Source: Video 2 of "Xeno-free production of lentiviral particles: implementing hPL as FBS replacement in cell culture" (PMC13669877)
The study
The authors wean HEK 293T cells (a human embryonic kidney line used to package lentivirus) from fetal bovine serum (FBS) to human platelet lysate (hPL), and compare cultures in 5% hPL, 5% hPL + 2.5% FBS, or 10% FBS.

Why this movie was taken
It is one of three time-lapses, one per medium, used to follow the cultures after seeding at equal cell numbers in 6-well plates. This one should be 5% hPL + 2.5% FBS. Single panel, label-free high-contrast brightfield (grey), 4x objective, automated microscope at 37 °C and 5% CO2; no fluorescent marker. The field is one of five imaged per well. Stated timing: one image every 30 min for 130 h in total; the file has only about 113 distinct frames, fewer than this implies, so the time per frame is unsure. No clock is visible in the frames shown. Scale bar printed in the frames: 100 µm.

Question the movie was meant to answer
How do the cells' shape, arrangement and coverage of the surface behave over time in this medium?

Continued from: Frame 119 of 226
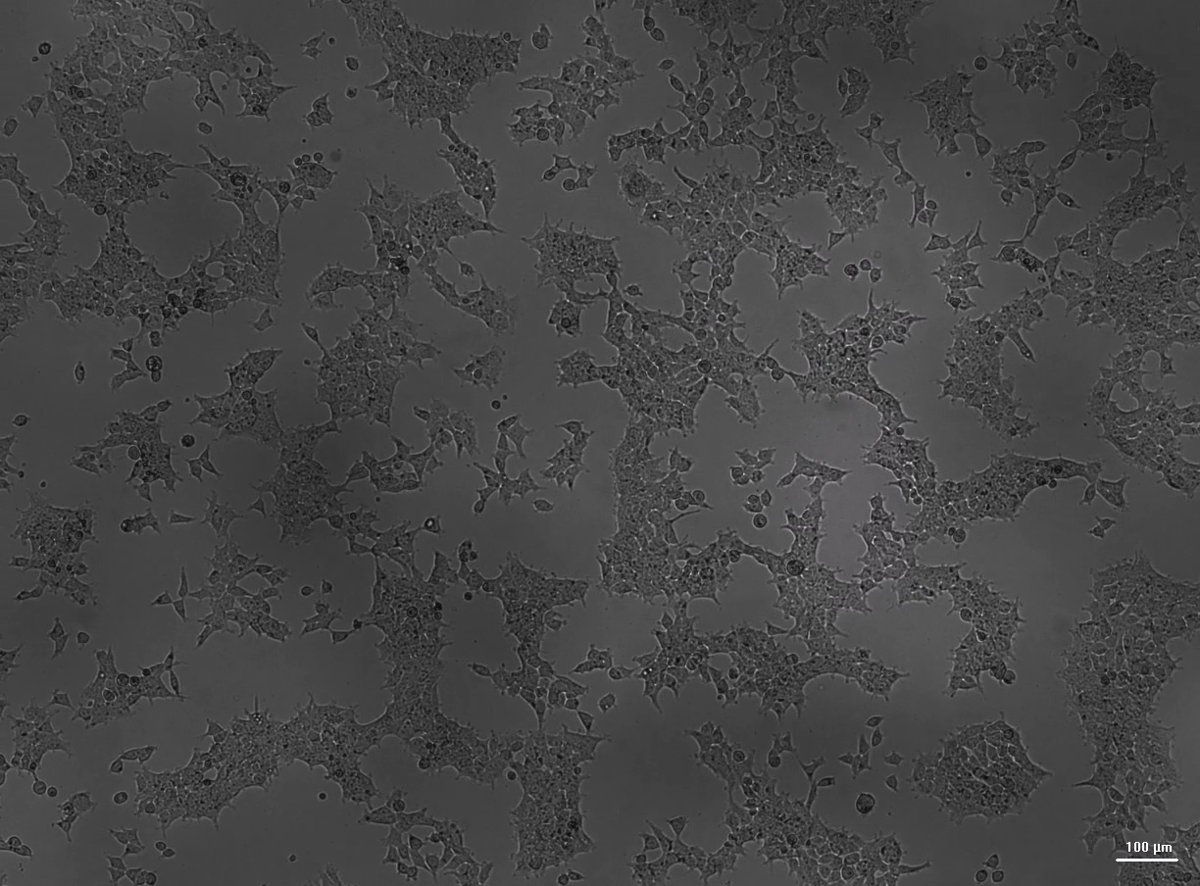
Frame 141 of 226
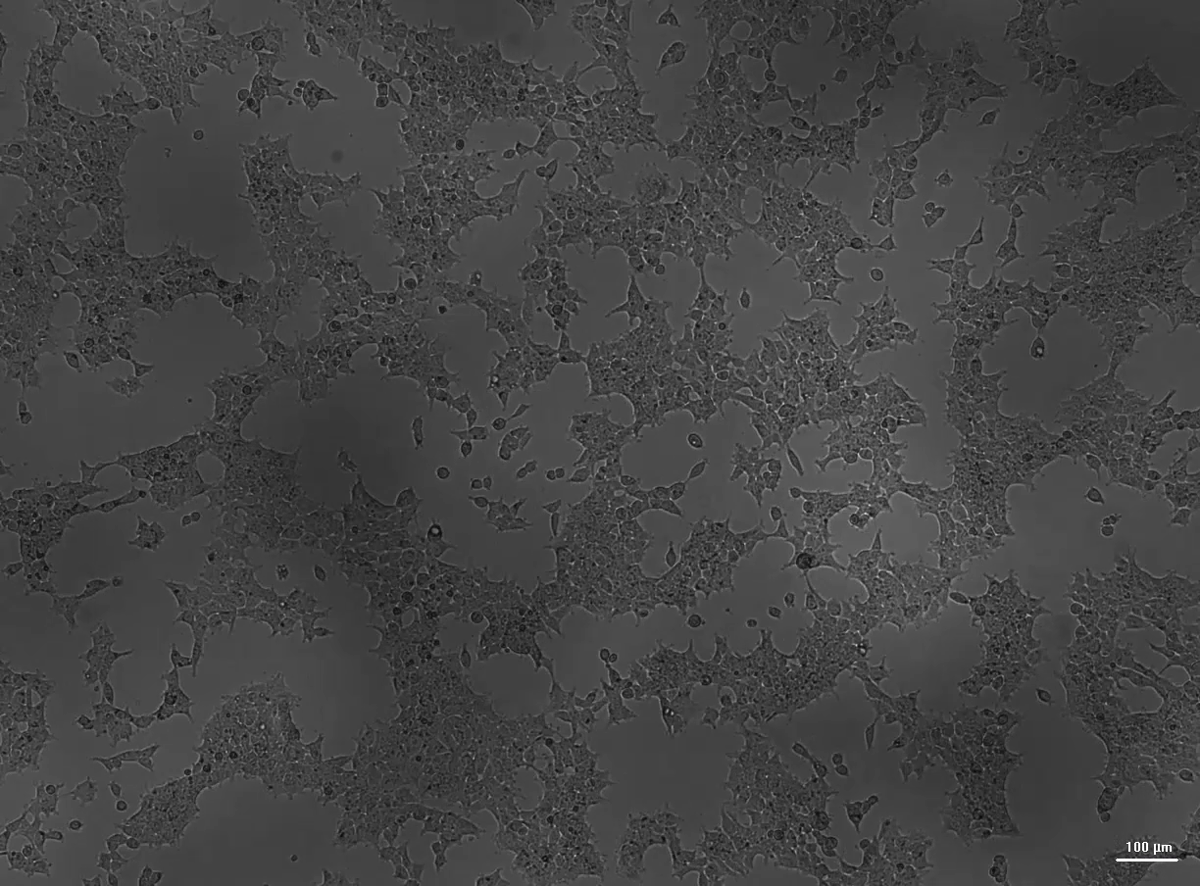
The network is becoming more continuous, but it is still trading links rather than simply filling in. A long band fuses with the curved island above it to form a broad column, while the cord that had joined the band's other side narrows, parts and later broadens against cells further in. This fits competition between pulls: cells probably reinforce well-populated contacts, and narrow ones yield. The compact island below a hanging arm loses its rounded outline and lengthens until the two nearly meet, as the arm's own neck to the network thins.

Tension also appears inside groups. A nearly solid sheet opens a small hole, then several elongated slits, probably where cell–cell contacts give way faster than spreading or division can refill them. Margins around many bare patches curve inward between spiky corners, as expected of contractile edges held by adhesions.

Coverage has risen, probably with continued division, yet large gaps remain. The probable large round cell is more exposed, among thin links, and still unflattened.

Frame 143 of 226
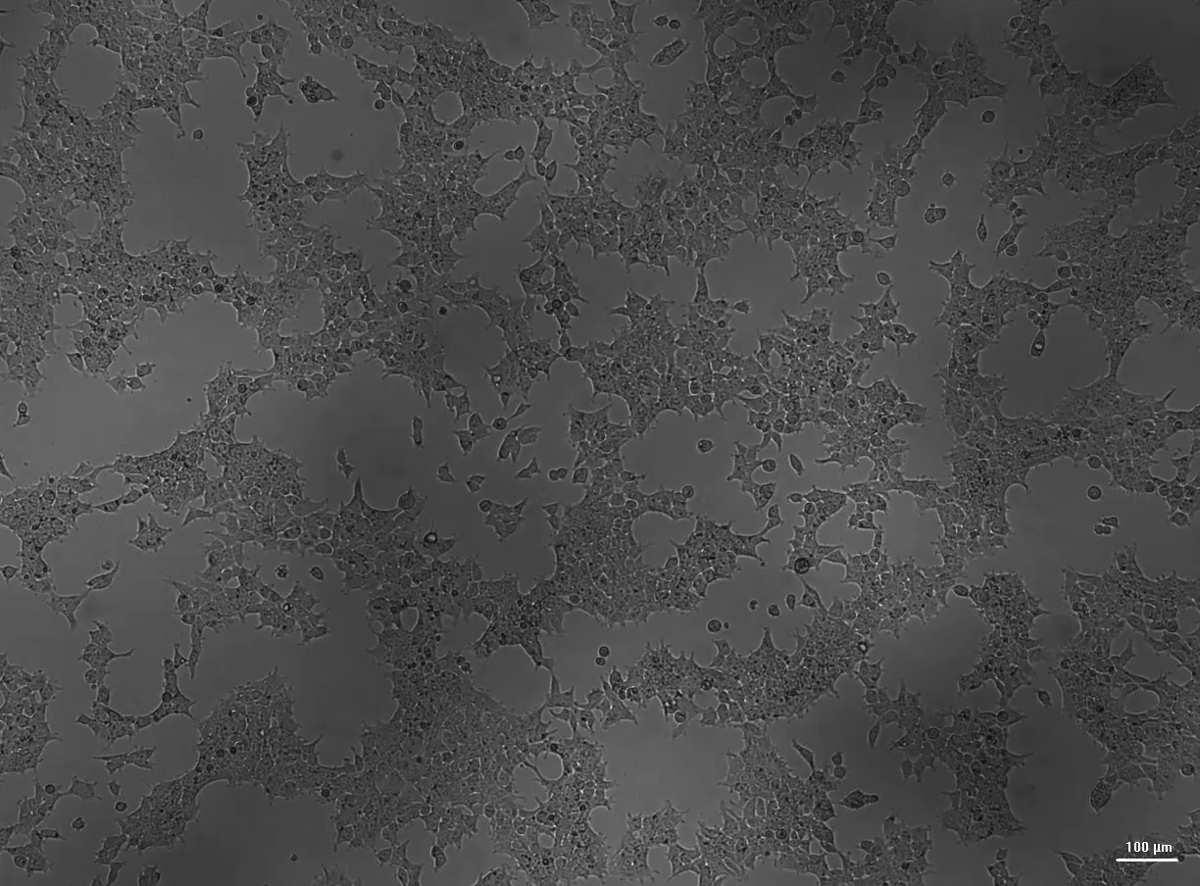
The network keeps its layout while its contacts go on changing at their usual pace. The field brightens abruptly here, but the cells move no more than between other neighbouring images, so this is one ordinary step and not a pause in the culture. The neck above the curved band's left-hand junction thins, while the band's tip joins the island beyond through two cellular arms around a small bare pocket. This again suggests load shifting between links. New openings appear within patches, and the probable large round cell, still unflattened, loses a thin link on one side.

Individual cells also change adhesion state in both directions within this single step. A round pair is gone, replaced by pointed cells at the nearby sheet margin, probably daughters respreading. Several isolated spindle or angular cells elsewhere are now round, consistent with mitosis or with weakened adhesion. Cell outlines look sharper within sheets, which the changed lighting probably explains rather than looser packing. Coverage rises by only a point or two.

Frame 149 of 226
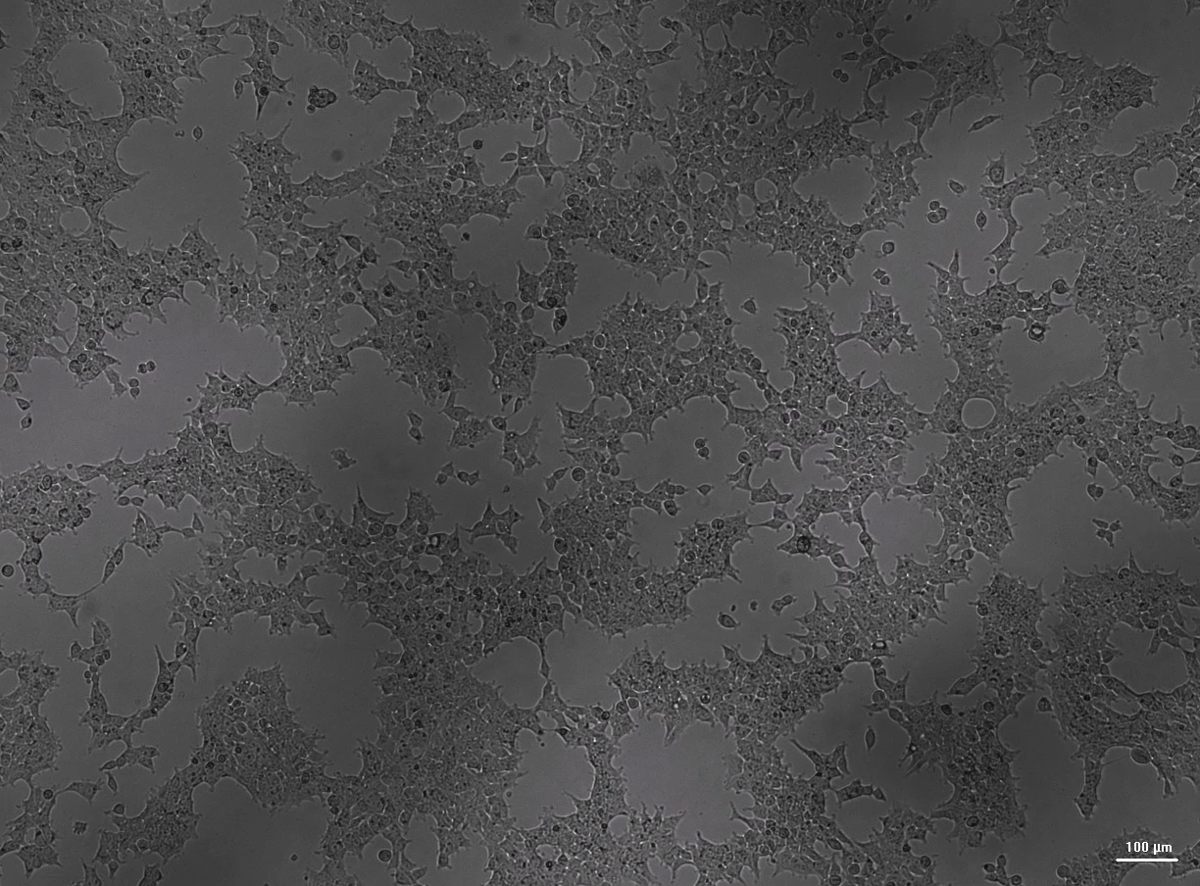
The network is redistributing tension: it tears open in some places while cells bridge gaps elsewhere. In the lower sheet, a small enclosed pocket widens until only thin cellular strands cross it, then those strands are gone and a narrow column remains on one side. In the band near the right-hand junction, a round opening of roughly 1,200 µm² appears between two successive images. Its smooth rim suggests cells pulled evenly outward after contacts failed, probably through actomyosin at the new edge.

Nearby, loose spindle cells line up into a chain from the upper sheet and become a continuous strand almost reaching the band below. The central cluster also closes a slit and joins this band. A stalk hanging from the band shortens, drawing its vacuole-bearing tip cell back toward the group.

Division continues: an isolated round cell becomes a touching pair, supporting mitosis as one cause of the rounding noted earlier. Gains slightly outweigh tears, and coverage rises by four or five percentage points. The probable large round cell remains unflattened.

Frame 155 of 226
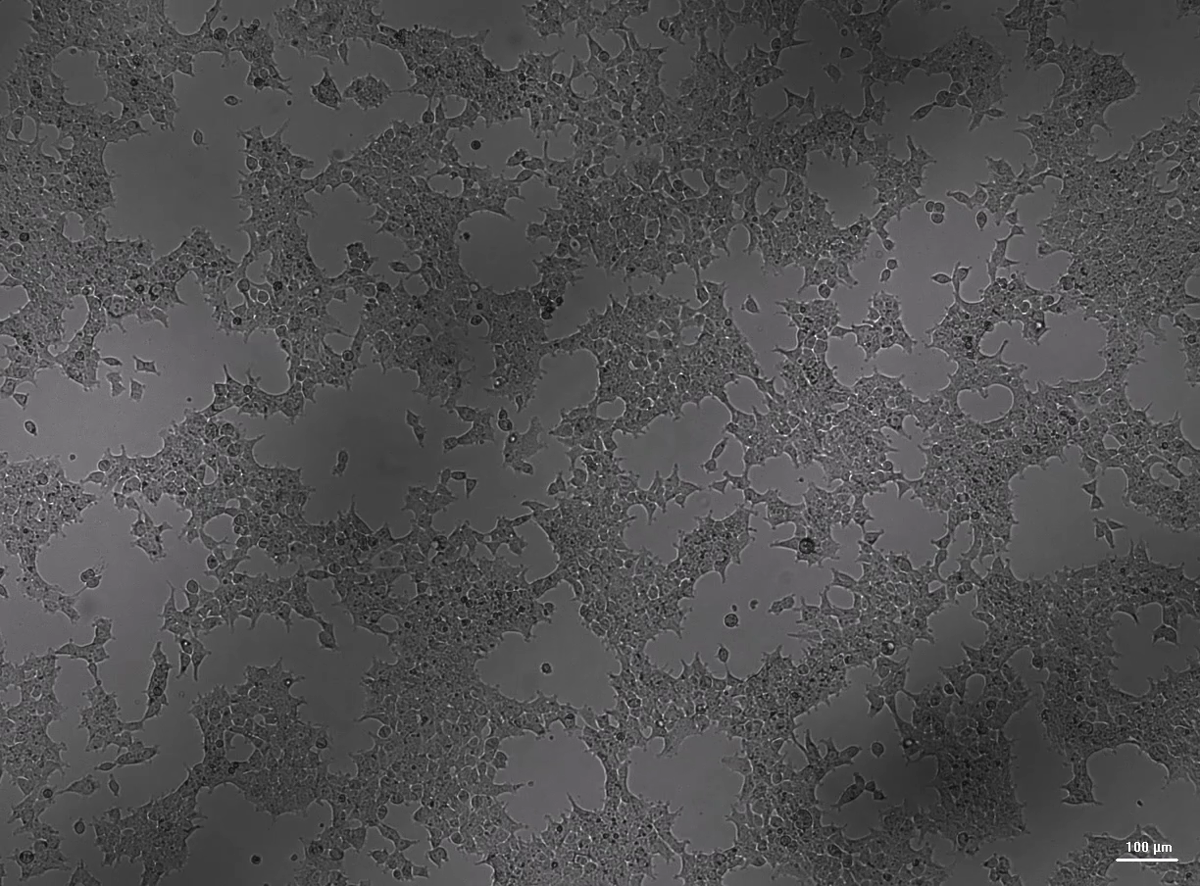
The network is still exchanging narrow tethers for broader contacts. A thin strand from the central sheet to the lower band disappears, while the sheet joins that band through a wider group of cells beside it. The dense lower-right island also closes the slit to its neighbour. Elsewhere traction wins: a short arm near the top breaks off as a separate island, and the smooth-edged opening in the right-hand band widens and loses its round outline, so tension around its rim is probably no longer even.

One bridging spindle cell shows how adhesion and division interact. It first loses one anchor and shortens beside a long thread, then appears as a compact pair, consistent with mitosis after losing load. Nearby, a round trio becomes angular, probably daughters respreading, and the vacuole-bearing cluster near the top flattens and grows spikes, again suggesting recovery.

Coverage changes little, and the probable large round cell remains unflattened.

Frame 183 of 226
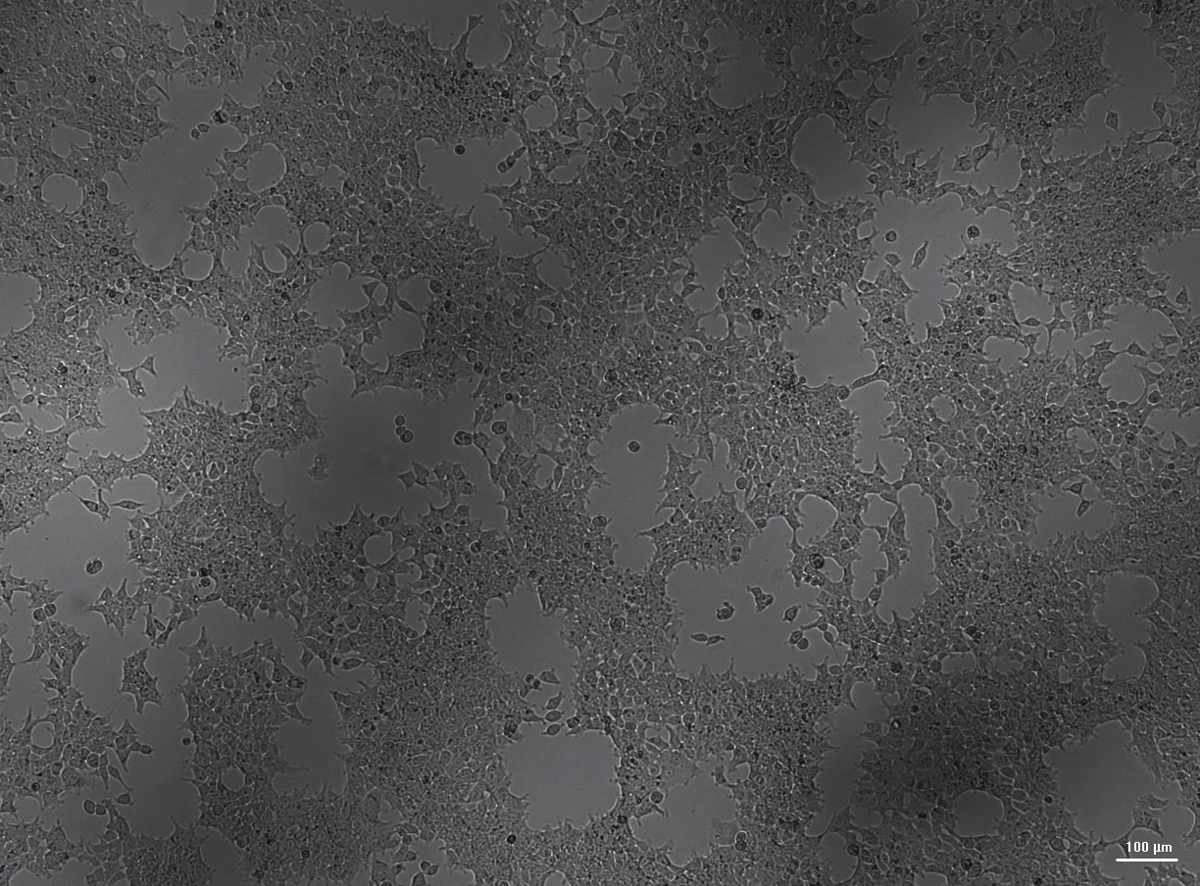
The culture is filling in from a network of broad bands to a sheet pierced by holes. Bare surface, already cut by cells into many separate pockets, now shrinks within them as coverage rises from about two-thirds to just over three-quarters of the field. Proliferation probably supplies much of the extra coverage, and cells merge along broad fronts: the channel between the upper central sheet and the cluster beside it narrows, is bridged, then largely fills.

Sheet tension still matters, because closing and tearing alternate at the same spot. The smooth-edged opening in the right-hand band first peaks near 2,600 µm², shrinks to about a seventh of that as edge cells move in, then reopens to most of its peak before narrowing again; it is still open at the end. The tear was therefore only partly and temporarily repaired, perhaps because new contacts there remain weak. Nearby, an older gap takes in a small new pocket, widens several-fold and lengthens until only a thin bridge separates it from the gap above, then starts to shrink. Concave rims between spiky corners again suggest contractile edges held at adhesions.

Several round single cells and pairs sit within gaps, in mitosis or only weakly attached. The probable large round cell remains unflattened, and the sheet is not yet confluent.

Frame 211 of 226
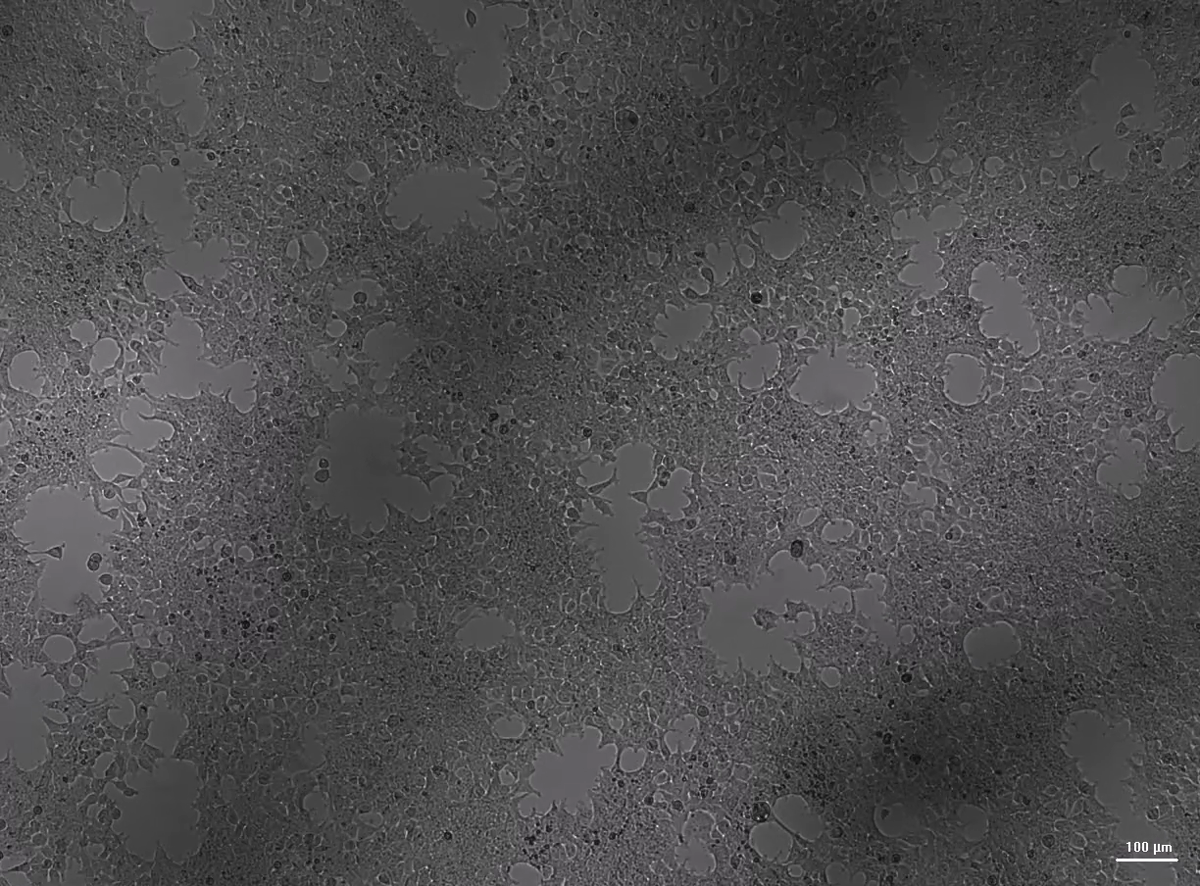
The culture is now closing its holes, moving toward confluence without yet reaching it. Most remaining gaps shrink or split. Margin cells probably crawl inward while division and crowding in the sheet supply cells behind them, though these frames cannot separate their shares. The large central-left gap roughly halves, and round cells once isolated in the upper-right gap end up at its margin as the sheet reaches them.

Closure is not one-way. In that gap, cells form a bridge that pinches off the lower lobe, then the bridge parts and the lobes rejoin, yet the whole gap still narrows. A thin bridge just below holds and is later absorbed as the pocket beneath it nearly fills. Nearby, an elongated opening enlarges, and a smooth-rimmed round hole appears late where cells had looked flat and stretched, suggesting local contacts still fail under tension.

Scattered dark, round cells persist within the sheet, probably weakly attached or dying. Dense regions now hide most cell borders.

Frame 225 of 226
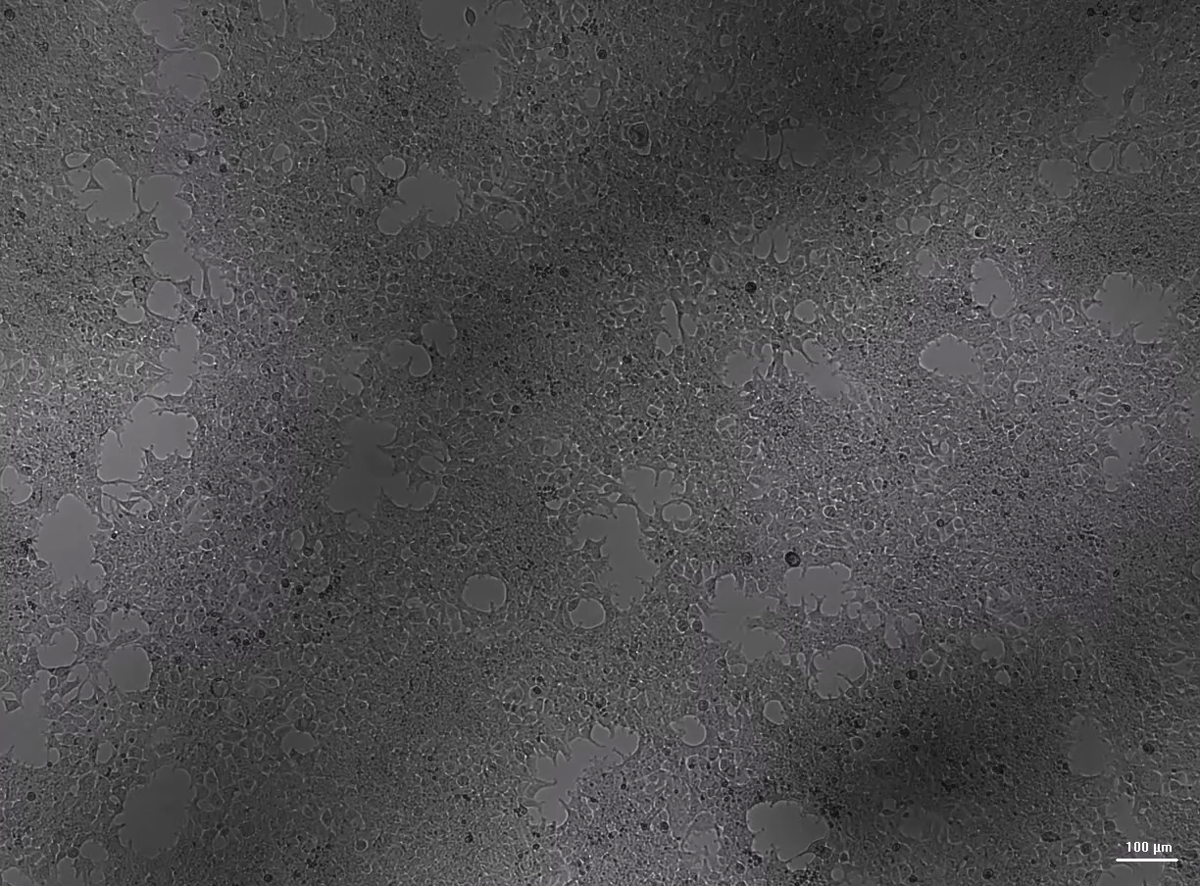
The culture ends as a nearly continuous but perforated sheet, still closing gaps overall while its thinnest partitions tear. The large central-left gap shrinks again, and several gaps in the upper right fill or nearly fill as margin cells reach inward, probably pushed by division and crowding behind them. Cells also cross the lower-central gap and divide it in two.

Tearing follows the same rule as in the network. On the left, a thin cellular partition between two pockets fails; they merge into one wider, smoother-edged opening, whose rim later regains spikes, probably as edge cells release tension, then protrude again. Two pockets near the bottom also join. The late round hole widens before partly shrinking, and new smooth-rimmed holes open elsewhere, so local contacts still yield.

Across the movie, this medium supported attachment, cohesion and expansion, with cells gathering before they covered the plastic. Full confluence is not reached, and scattered dark, round cells remain.

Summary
HEK 293T cells build a sheet through integrin adhesion, actomyosin traction, probably cadherin-based cohesion, and division. Times are frame numbers. The file holds 113 different images, so 130 h would average about 1.15 h per image, not 30 min; time is lost once, between frames 33 and 35, where the films of the other two media break too. The brightness change at 141–143 is not a time skip.

At frame 1, most cells are round, single or in small clumps. By frames 17–25 they flatten, polarise and pull on neighbours. Divisions are recognisable from about frame 15 and plain by 33, and cohesive islands are present at frame 35. Through frames 35–91, islands grow and fuse while narrow necks part. By frame 119 they form a branching network, and by 141 the bare surface is cut into separate pockets. Links are exchanged through frame 155, with holes opening while other gaps close. From 155 to 183, bands thicken into a perforated sheet, and by 225 most plastic is covered.

Expansion probably combines division, capture of neighbours and edge crawling, in unmeasured proportions. Broad contacts usually last, whereas narrow ones tend to fail under tension, though some thicken.

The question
This movie answers the question clearly for the sequence and partly for rates. Cells change from round (frame 1) to angular or spindle-shaped (17–25), then pack into spiky-edged islands (35), a network (119–155) and a perforated sheet (183–225). Measured coverage, including cell rims and so a little high early, rises from 13–16% (1) to about a quarter (37), half (117), 63–66% (155), 75–78% (183) and 91–92% (225). Cells gather before they cover the plastic, and full confluence is not reached. The pause and uncertain timing prevent a growth rate per hour.

The companion films give context. In the film listed as 10% FBS, cells form compact islands that merge, and the field starts sparser (about 10%) yet reaches about 99%. In the film listed as 5% hPL alone, cells form a network like this one, but coverage peaks near 60% and then falls to about 42% as gaps widen and the bands condense. The mixed medium thus combines a network with continued closure, as if hPL favours cords and a little FBS helps the sheet hold and spread. That is a guess from one field per medium; replicate wells are needed.

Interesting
1. A smooth-rimmed hole opens within a cell band between two images (147–149), grows to about 2,600 µm² (159), shrinks to a seventh of that (173), reopens (177) and is still open at 183; other round holes open at 207–225. This could be tension-driven rupture followed by edge crawling. In other epithelial monolayers, stretch can rupture the sheet (PMC11525174), and MDCK monolayers on soft substrates form holes spontaneously (PMC13469578). I am confident of the opening and repeated closing, moderately of the cause; local cell death or weak adhesion are alternatives. Test with myosin inhibition, traction-force imaging and a death dye.

2. Tethers have different fates: some part, while one thickens into a multicellular band (91–119). Surviving links may recruit cells and junctions. The fates are clear, the mechanism a guess. HEK 293 cells express N-cadherin themselves (PMC5936767), so test with labelled N-cadherin and nuclei, and laser cutting of tethers.

3. Two oversized cells differ. One never visibly flattens and probably persists from frame 1 to 225 among spreading neighbours. Another, broad and flat, rounds by 91, stays round to 107, then respreads as one cell by 111 with no daughters seen. The first could be polyploid, senescent or adhesion-defective; the second could have failed mitosis or briefly lost adhesion. The shapes are clear, but identity across the pause is inferred. Test with DNA content, senescence and viability stains, integrin staining and continuous tracking.

